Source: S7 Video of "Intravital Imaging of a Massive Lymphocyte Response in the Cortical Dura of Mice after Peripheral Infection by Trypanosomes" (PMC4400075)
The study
The authors infect mice intraperitoneally with Trypanosoma brucei brucei, the parasite used to model sleeping sickness, and image the meninges and superficial cortex of anaesthetised mice through the thinned parietal skull, without a craniotomy. They ask where parasites and immune cells are located, and how they move.

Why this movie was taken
It is part of the description of trypanosomes in the meninges, 21 days after infection. The trypanosomes express mCherry (red). Green is second harmonic generation, a label-free signal from collagen (skull bone also gives it). Blood plasma is labelled by intravenous 705 nm quantum dots; their display colour is not stated, but by elimination they are probably the orange-yellow. Excitation 1040 nm. Single panel; the frame width is given as 212 µm. The frame interval is not stated; the authors usually imaged trypanosomes in one nominal XY plane, at up to about 8 frames per second. The parasite line (probably GVR35) and mouse strain are not given for this movie.

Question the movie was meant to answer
Where are the trypanosomes relative to the blood vessels and collagen, and how, if at all, do they move?

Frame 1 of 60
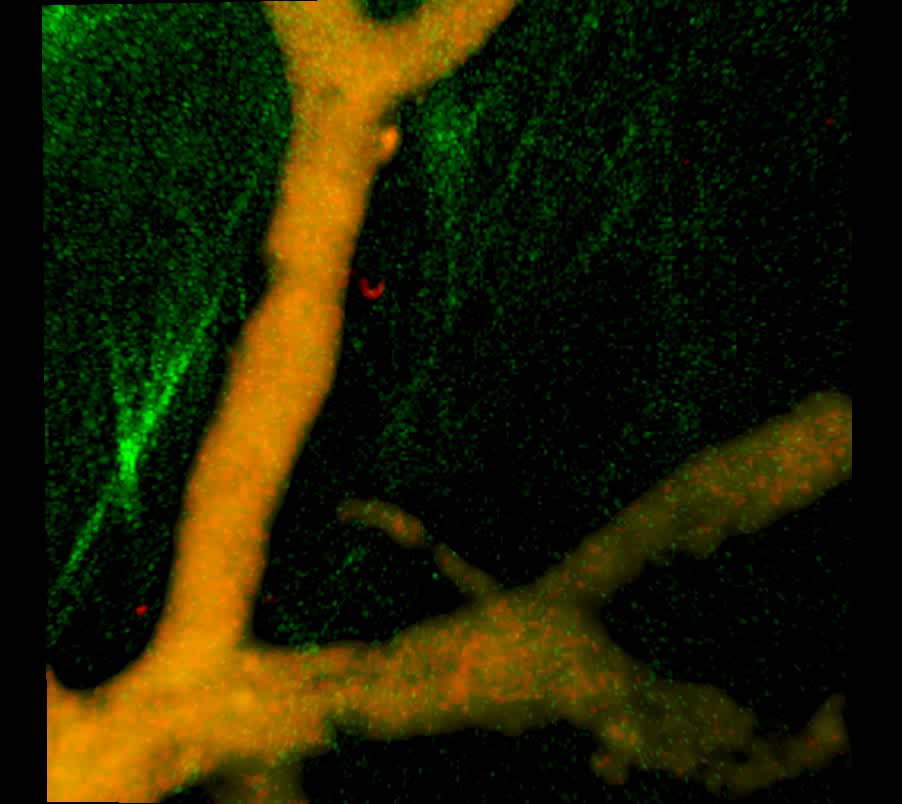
This is the living meninges, where collagen-rich connective tissue carries blood vessels over the brain. Plasma quantum dots, probably the signal filling the branched tubes, mark the vessel lumens. The main trunk is about 20 µm wide and joins several branches, so it is probably a venule, though one frame cannot show flow direction. Its smooth, sharp edges, with little plasma signal beyond them, give no sign of gross leakage here. Second harmonic marks collagen: one strong bundle runs obliquely beside the trunk, with fainter fibres on the other side, consistent with dura.

*T. b. brucei* lives extracellularly in blood and tissue fluid. Its flagellum, attached along the cell body, beats and bends the whole cell, driving it forward. At day 21, the question is whether parasites have left the blood and can move among the fibres.

One mCherry-positive trypanosome, bent into a U, lies a few micrometres outside the trunk's plasma column, so it appears extravascular. The bend suggests a flexing body, but motion is still untested. Smaller mCherry spots, including one between the trunk and the collagen bundle, may be parts of parasites crossing the optical plane. An elongated, reddish streak of about a trypanosome's length lies across the side vessel; it could be a parasite in, over or under that vessel. The finer reddish speckle within the vessels could be blood-borne parasites or merely quantum-dot bleed-through.

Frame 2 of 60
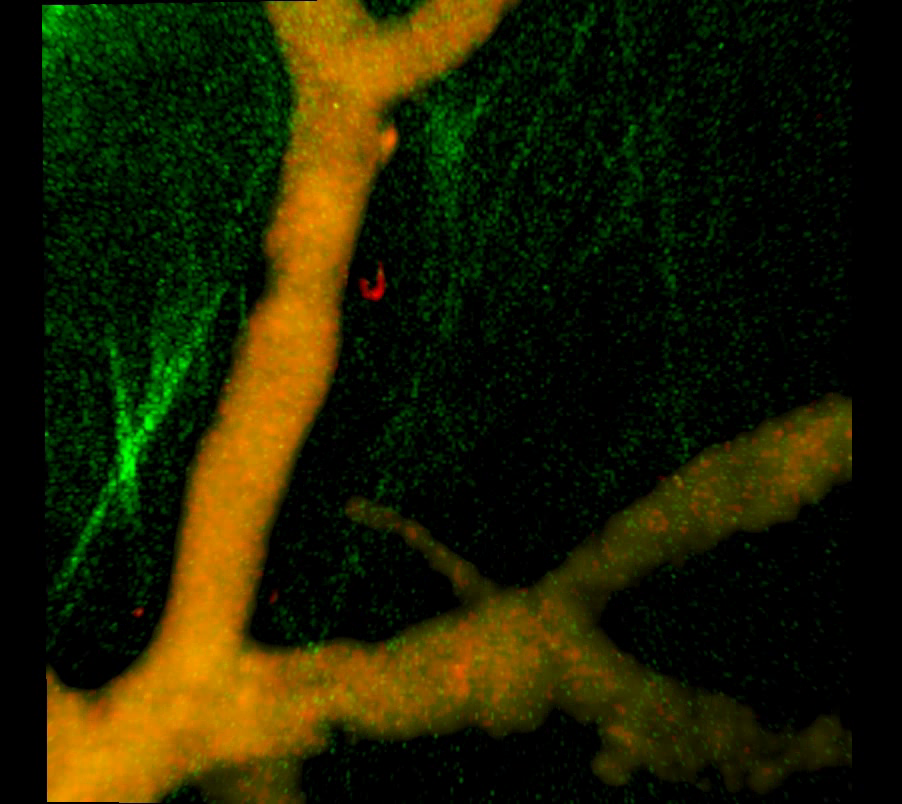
The extravascular trypanosome has changed shape without leaving its place beside the trunk: its U has become a hook, with one arm now reaching about 4 to 5 µm further along the vessel while the bend stays put. A beating flagellum would do this, because it is attached along the flexible cell body and bends the body with it. Flexing that carries the cell nowhere would fit a parasite held or confined by the tissue, but one interval cannot show that. Part of the change may instead be more of the body tilting into the optical plane.

The thin side branch, interrupted before, is now continuous, while the trunk outline and the plasma-bright knob on it look the same. A plasma-excluding blood cell that has moved on would explain this, so the gap need not mean blocked flow; a small shift of focus is still possible.

The two small mCherry spots flanking the trunk's lower end persist with shifts of only about 1 µm and slight shape changes. This fits parasites staying locally, mostly out of plane. The elongated streak over the side vessel also stays where it was while the fine speckle around it rearranges, so it is probably not something carried by the blood.

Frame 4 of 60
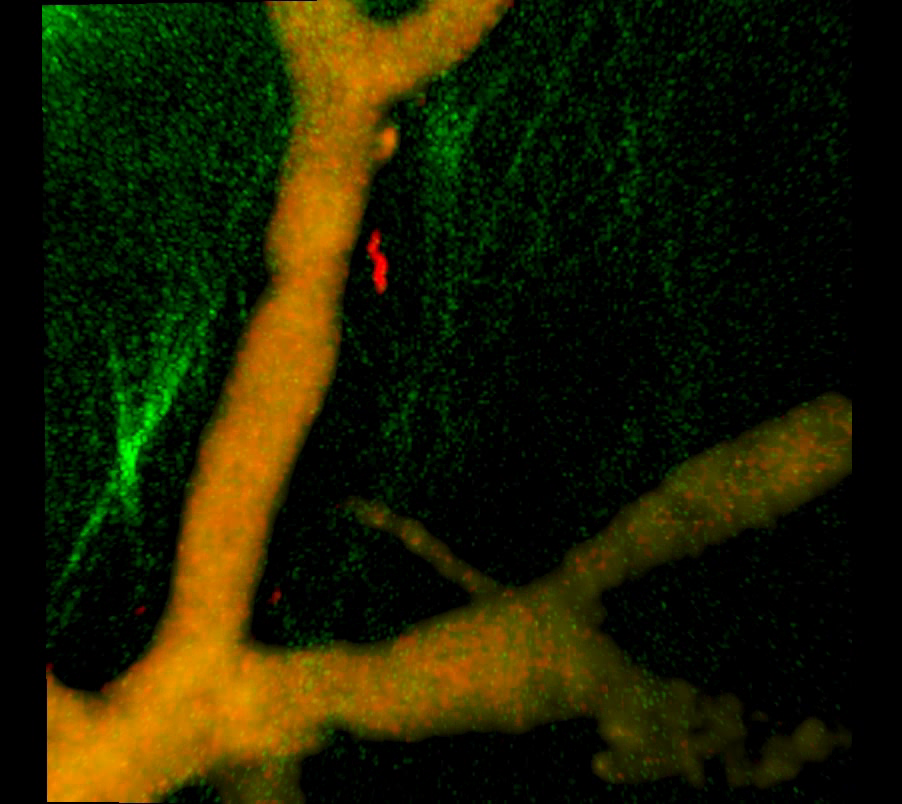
The trypanosome beside the trunk has straightened, passing from U to J to a gently wavy rod about 16 µm long, lying roughly along the vessel wall. Its upper end has advanced about 8 µm in total, while the bend held its place at first and then disappeared as the trailing arm was drawn in, leaving the lower end only about 2 µm higher. The whole cell has therefore shifted a few micrometres, which revises the earlier impression of flexing without travel.

This would fit a parasite threading its body around a bend, pulled by its flagellar beat. The upper tip is the thinner end, so it is probably the anterior, which leads in forward swimming. Simple unbending remains possible, and the stronger mCherry signal suggests more of the body now lies in the focal plane.

It stays several micrometres outside the plasma column, still extravascular. The two small mCherry spots flanking the trunk remain local, one dimming and returning as though grazing the plane.

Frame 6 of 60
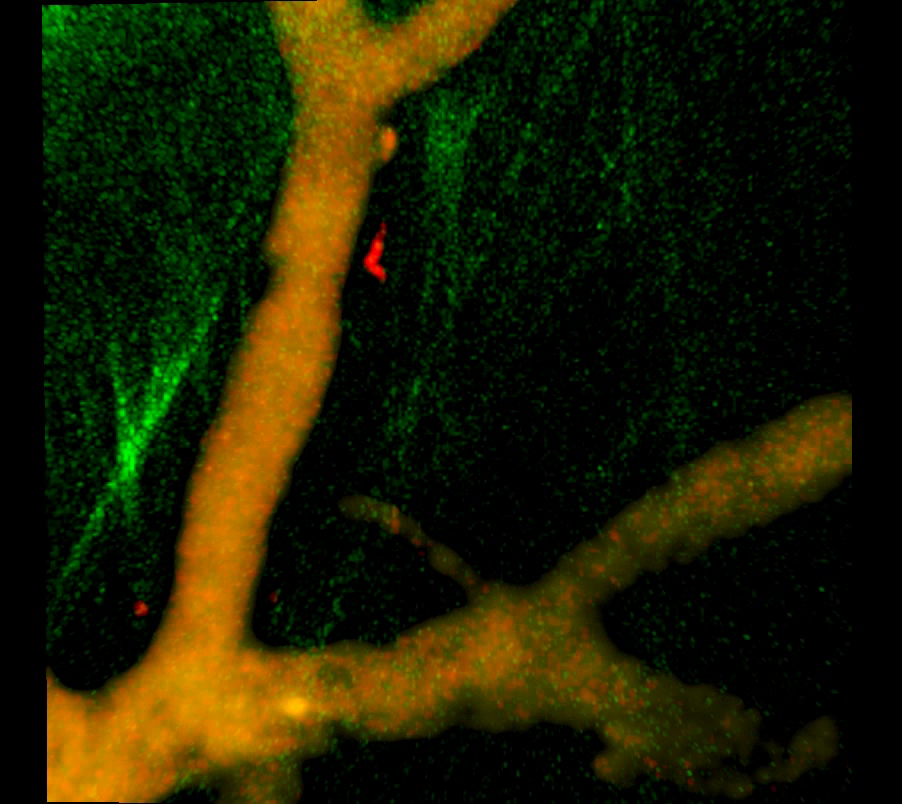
The trypanosome beside the trunk is bending again and edging along the vessel: its straightened body first gains a slight kink, then folds into an open angle with its vertex toward the vessel. Both ends finish about 2 to 3 µm further in the direction of the thinner tip, mostly in the second step. Translation of the whole cell supports slow forward crawling over simple unbending, with flagellar bending probably driving it and the surrounding tissue slowing it. The thinner leading tip fits an anterior end.

The two small mCherry spots stay put, but one brightens as the other dims, so a uniform focal shift is not the only cause; body parts moving through the plane would fit.

Inside the vessel junction, a plasma-bright body and a nearby dark patch appear in the current frame, perhaps a quantum-dot clump or labelled leukocyte and a plasma-excluding blood cell. The thin branch's gap came back and partly refilled, as passing blood cells would make it do.

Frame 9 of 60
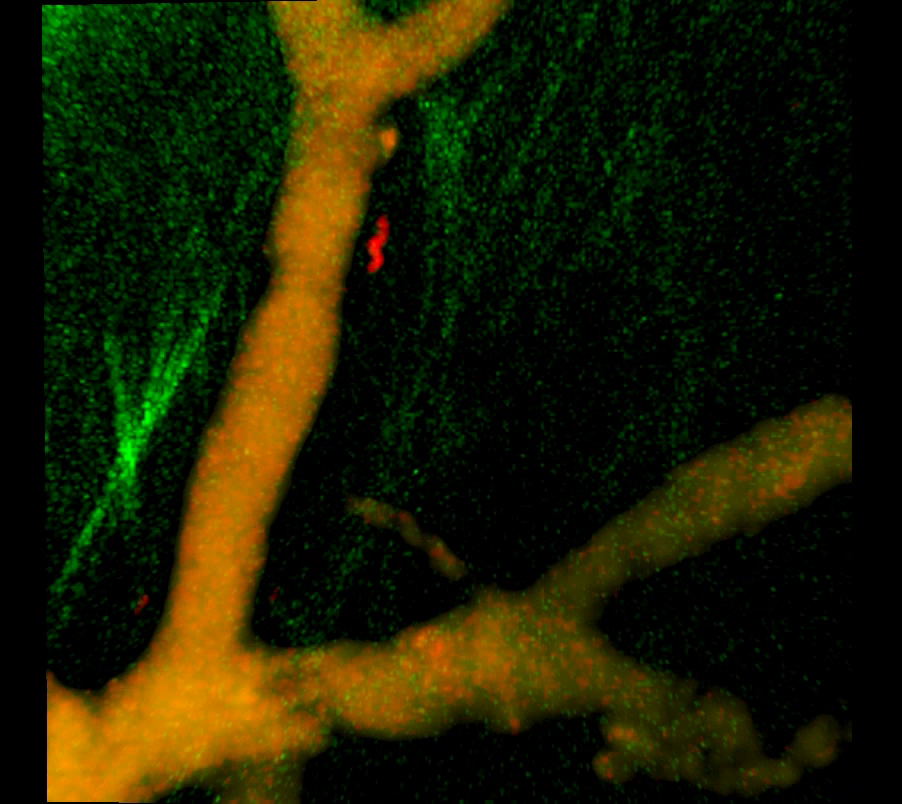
The trypanosome beside the trunk keeps flexing but has nearly stopped advancing. Its open angle straightens, tightens into a compact S, then relaxes into a shallow zigzag. Its thinner tip moves forward and then back, leaving both ends only about 1 to 2 µm ahead. Several bends along one body fit flagellar waves that, in this tissue, yield little travel, so the earlier crawling looks intermittent.

The mCherry spot between trunk and collagen bundle lengthens into a short oblique rod, probably because more of a parasite has tilted into the plane; it too stays local.

The plasma-bright body vanished within one frame, which fits something carried off by flow, though it could have left the focal plane. By contrast, the faint streak that has lain over the side vessel sharpens into a curved, mCherry-like body about 10 µm long, persists through the next frame and is now a blurred patch, having shifted about 8 µm toward the vessel's margin. Such slow, local travel does not fit a cell carried freely in blood. It is probably a parasite at the wall or just outside it, though quantum-dot bleed-through is not excluded.

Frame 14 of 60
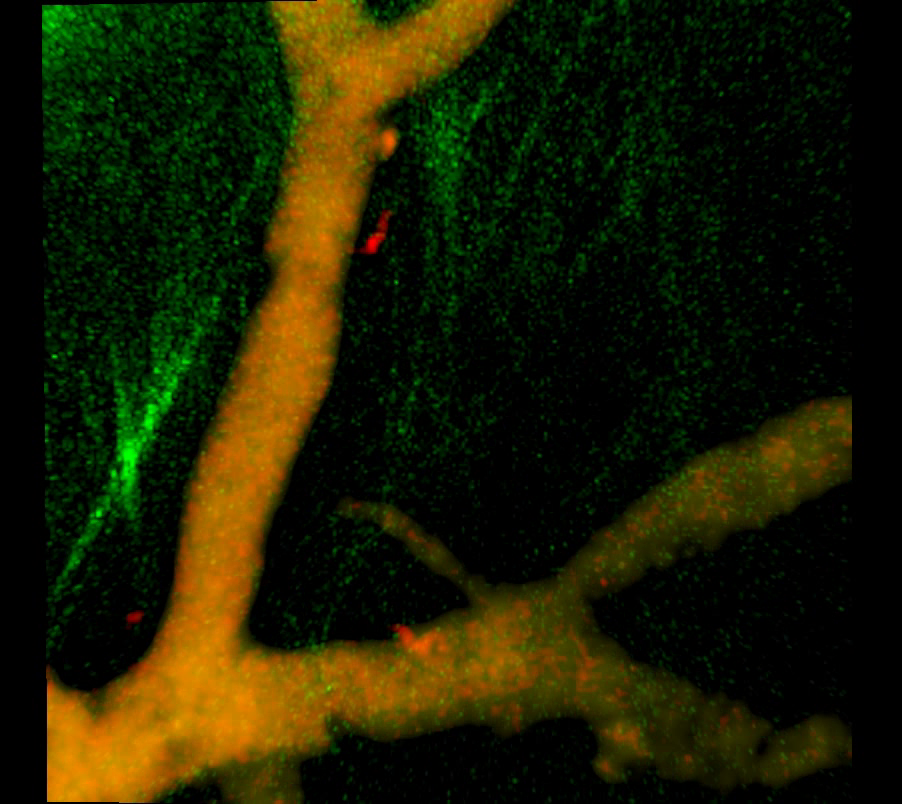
The patch over the side vessel now reads as a trypanosome flexing against the vessel wall. It sharpens into a bent, zigzag body, and one end, bright with mCherry alone, projects a few micrometres past the plasma edge. That makes bleed-through unlikely. It has shifted only about 5 µm while changing shape, so it is probably outside the lumen, lying over or under the vessel, though a cell attached to or crossing the wall is not excluded.

The parasite beside the trunk creeps on: its trailing end advances steadily by about 5 µm, while its thin, dimmer tip probes ahead and partly retracts or leaves the plane. Slow net travel has therefore resumed.

Near the collagen bundle, the rod becomes a compact spot about 3 µm away, as if that parasite had turned end-on; the spot on the trunk's other side has faded.

The thin branch breaks up and then refills. Its gap appears progressively nearer the side vessel from frame 9 to 11, as a plasma-excluding blood cell draining that way would produce.

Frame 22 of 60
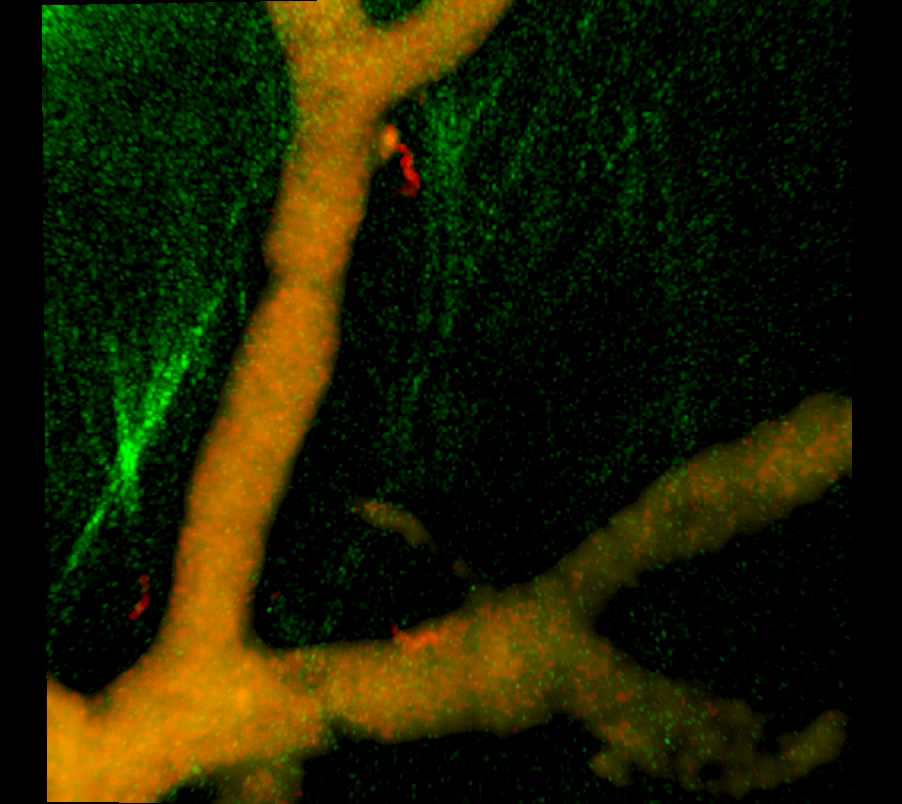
The trypanosome beside the trunk breaks from creeping into a burst of travel. It first edges forward only about 5 µm behind its probing thin tip, then covers most of the roughly 18 µm total in the last few frames. It bends throughout and drifts outward from the wall, toward a collagen strand. This fits flagellar propulsion that becomes effective once the body finds an open path, though release from an attachment is equally possible. Its thin end now curls beside a small plasma-bright knob on the trunk; contact cannot be judged in one plane.

The other two parasites flex without travelling. The one over the side vessel flattens its zigzag in place. Near the collagen bundle, the compact spot unfolds into a wavy body about 11 µm long while its lower end stays put.

The thin branch is sometimes whole while the fragmented vessel end is broken, and its gap changes position, so passing blood cells explain it better than focal drift.

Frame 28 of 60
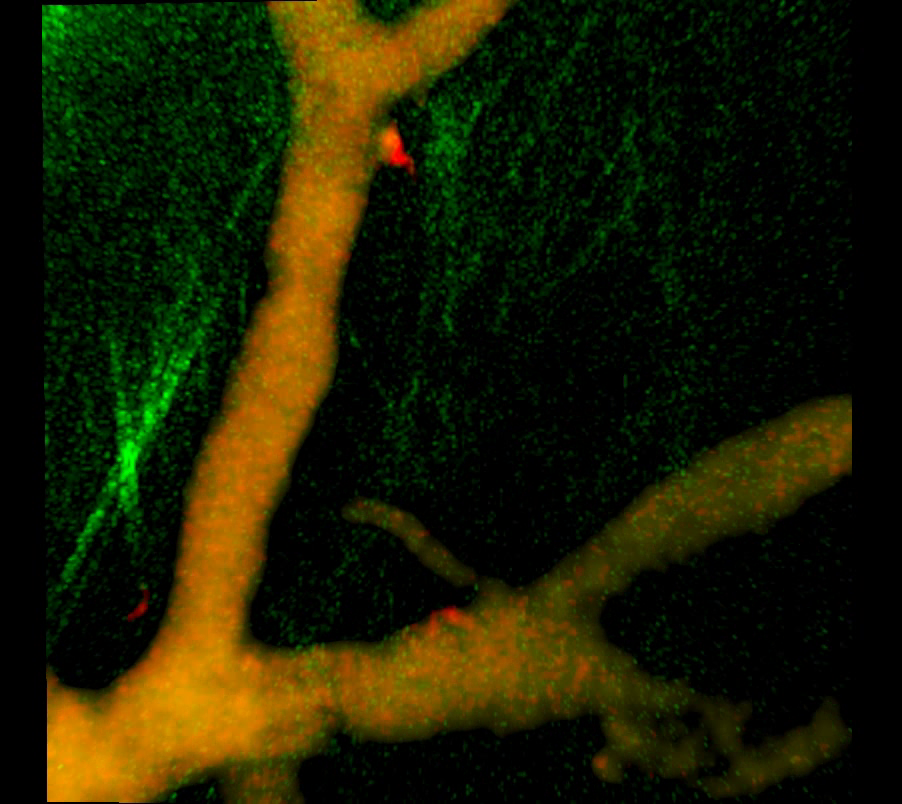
The trypanosome beside the trunk has stopped racing and now works itself against the plasma-bright knob. Its trailing end is drawn up about 5 µm while the front overlaps the knob, leaving a short, bright tail. A flexible body folding against an obstacle, or tilting through the plane, would give this. The knob could be a small vessel cut across or a perivascular macrophage loaded with quantum dots, so neither vessel entry nor capture can be inferred from overlap.

The parasite over the side vessel, which had only flexed in place, now travels: after little movement it shifts mostly midway through the interval, about 9 µm in all, following the vessel margin and ending arched along it. Movement that bends with the wall fits crawling in the perivascular tissue, rather than being carried in blood.

Near the collagen bundle, the third parasite shortens almost to a spot and reopens as a crescent, its lower end fixed throughout, strengthening the case for local anchoring or confinement.

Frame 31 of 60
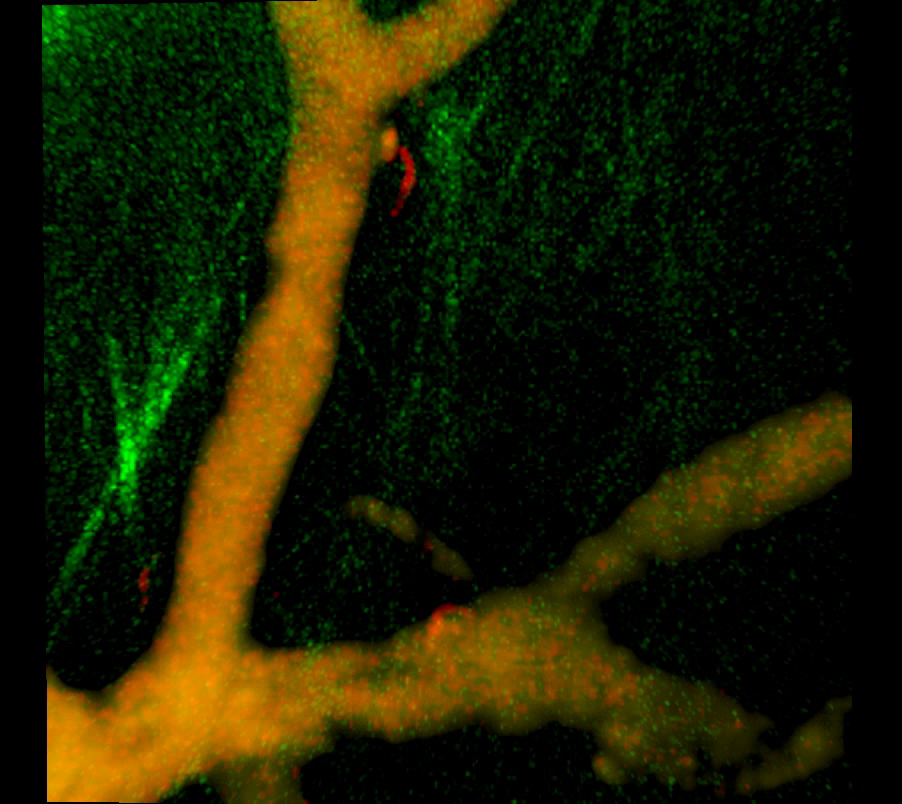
The trypanosome at the plasma-bright knob has come away from it. Its rear end first eases outward, the body curls into a hook, and in the last step it stretches into an arc about 18 µm long. The former rear now lies about 12 µm back along the vessel, and the knob remains with no parasite over it, so the overlap was neither lasting capture nor vessel entry. Backing out by a reversed flagellar beat, known in trypanosomes, would fit. The far end is now thinner, though, so the cell may instead have turned round, or simply unfolded.

The parasite over the side vessel stops travelling and tightens its arch at the margin, so its movement is intermittent too.

Near the collagen bundle, the third parasite dims, then straightens upright, its lower end shifting about 3 µm toward the trunk. That weakens my case for a fixed anchor and favours loose confinement. Across the trunk, the faded mCherry spot briefly returns, as if part of another parasite crossed the plane.

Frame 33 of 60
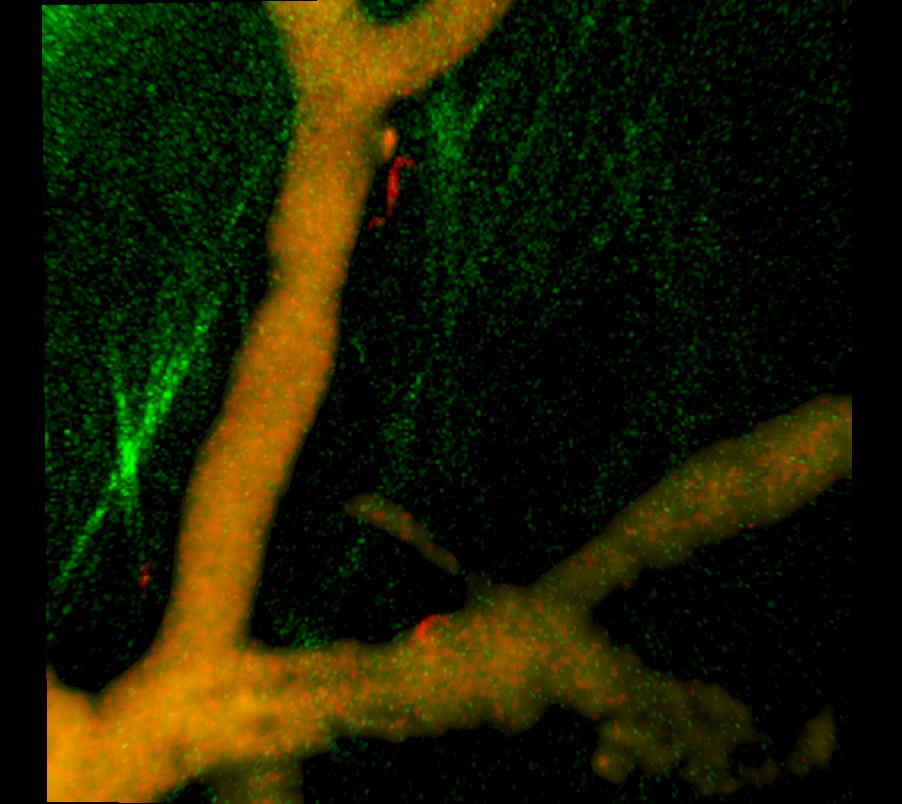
The trypanosome at the knob did not leave for good. It first folds into a hairpin, its two arms pointing back along the vessel and its bend against the knob, then stretches into an S-shape with the lower end angled toward the trunk wall and the upper part about 3 µm clear of the knob. Large bends with little net travel fit repeated flagellar beating against an obstacle. They also weaken the reversed-swimming idea from the last note, since folding and unfolding alone can swing the ends about. It still lies just outside the plasma.

The parasite over the side vessel straightens across the margin, then re-forms a curve about 4 µm closer to the trunk, still hugging the wall while blood-borne signal changes around it.

Near the collagen bundle, the third parasite brightens, then fades in place, probably tilting through the plane.

The thin branch now shows a stub joining it to the side vessel. Its gap widens and mostly refills while the collagen keeps its brightness, so passing blood cells are a better explanation than focal drift.

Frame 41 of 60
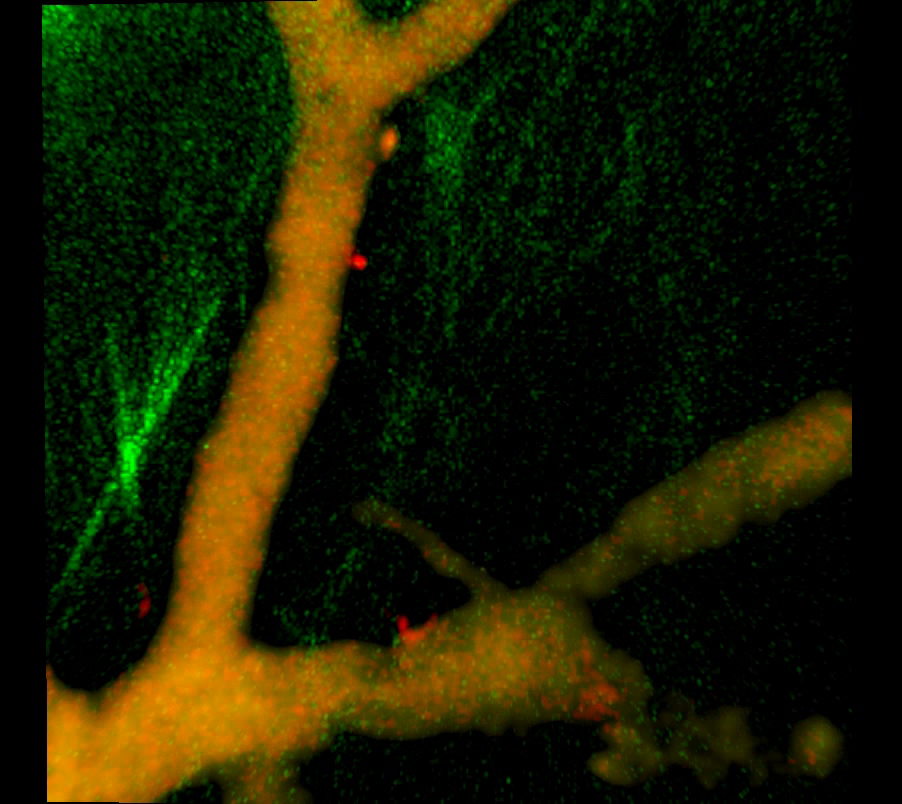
The trypanosome that was working against the knob leaves it and travels back along the trunk. Its lower end leads to the plasma margin while its upper part is drawn after it, a fast shift of roughly 20 µm, done by midway. The body then shortens to a spot at the margin, almost vanishes for one frame and returns at the same place as a compact bright spot about 4 µm across. Probably the cell has turned steeply through the optical plane and slid over or under the vessel edge; wall attachment or crossing is possible, but one plane cannot show it. This real travel away from the knob revives backward swimming as an option, alongside a turn-round: in artificial collagen networks and narrow pillar arrays, about half of persistent swimmers move backward by reversing the flagellar beat [PMC3499580].

The parasite at the side-vessel margin shuttles. It unrolls to about 15 µm and slides some 6 µm away from the trunk, its tip reaching the foot of the thin branch, then reverses by about 9 µm and re-bends into a U with both tips outside the plasma. The net gain toward the trunk is only a few micrometres. The one near the collagen bundle lengthens, breaks into spots and re-forms slightly lower, still local.

A diffuse mCherry-like patch newly overlies the side vessel beyond its junction, perhaps another parasite or merely bleed-through.

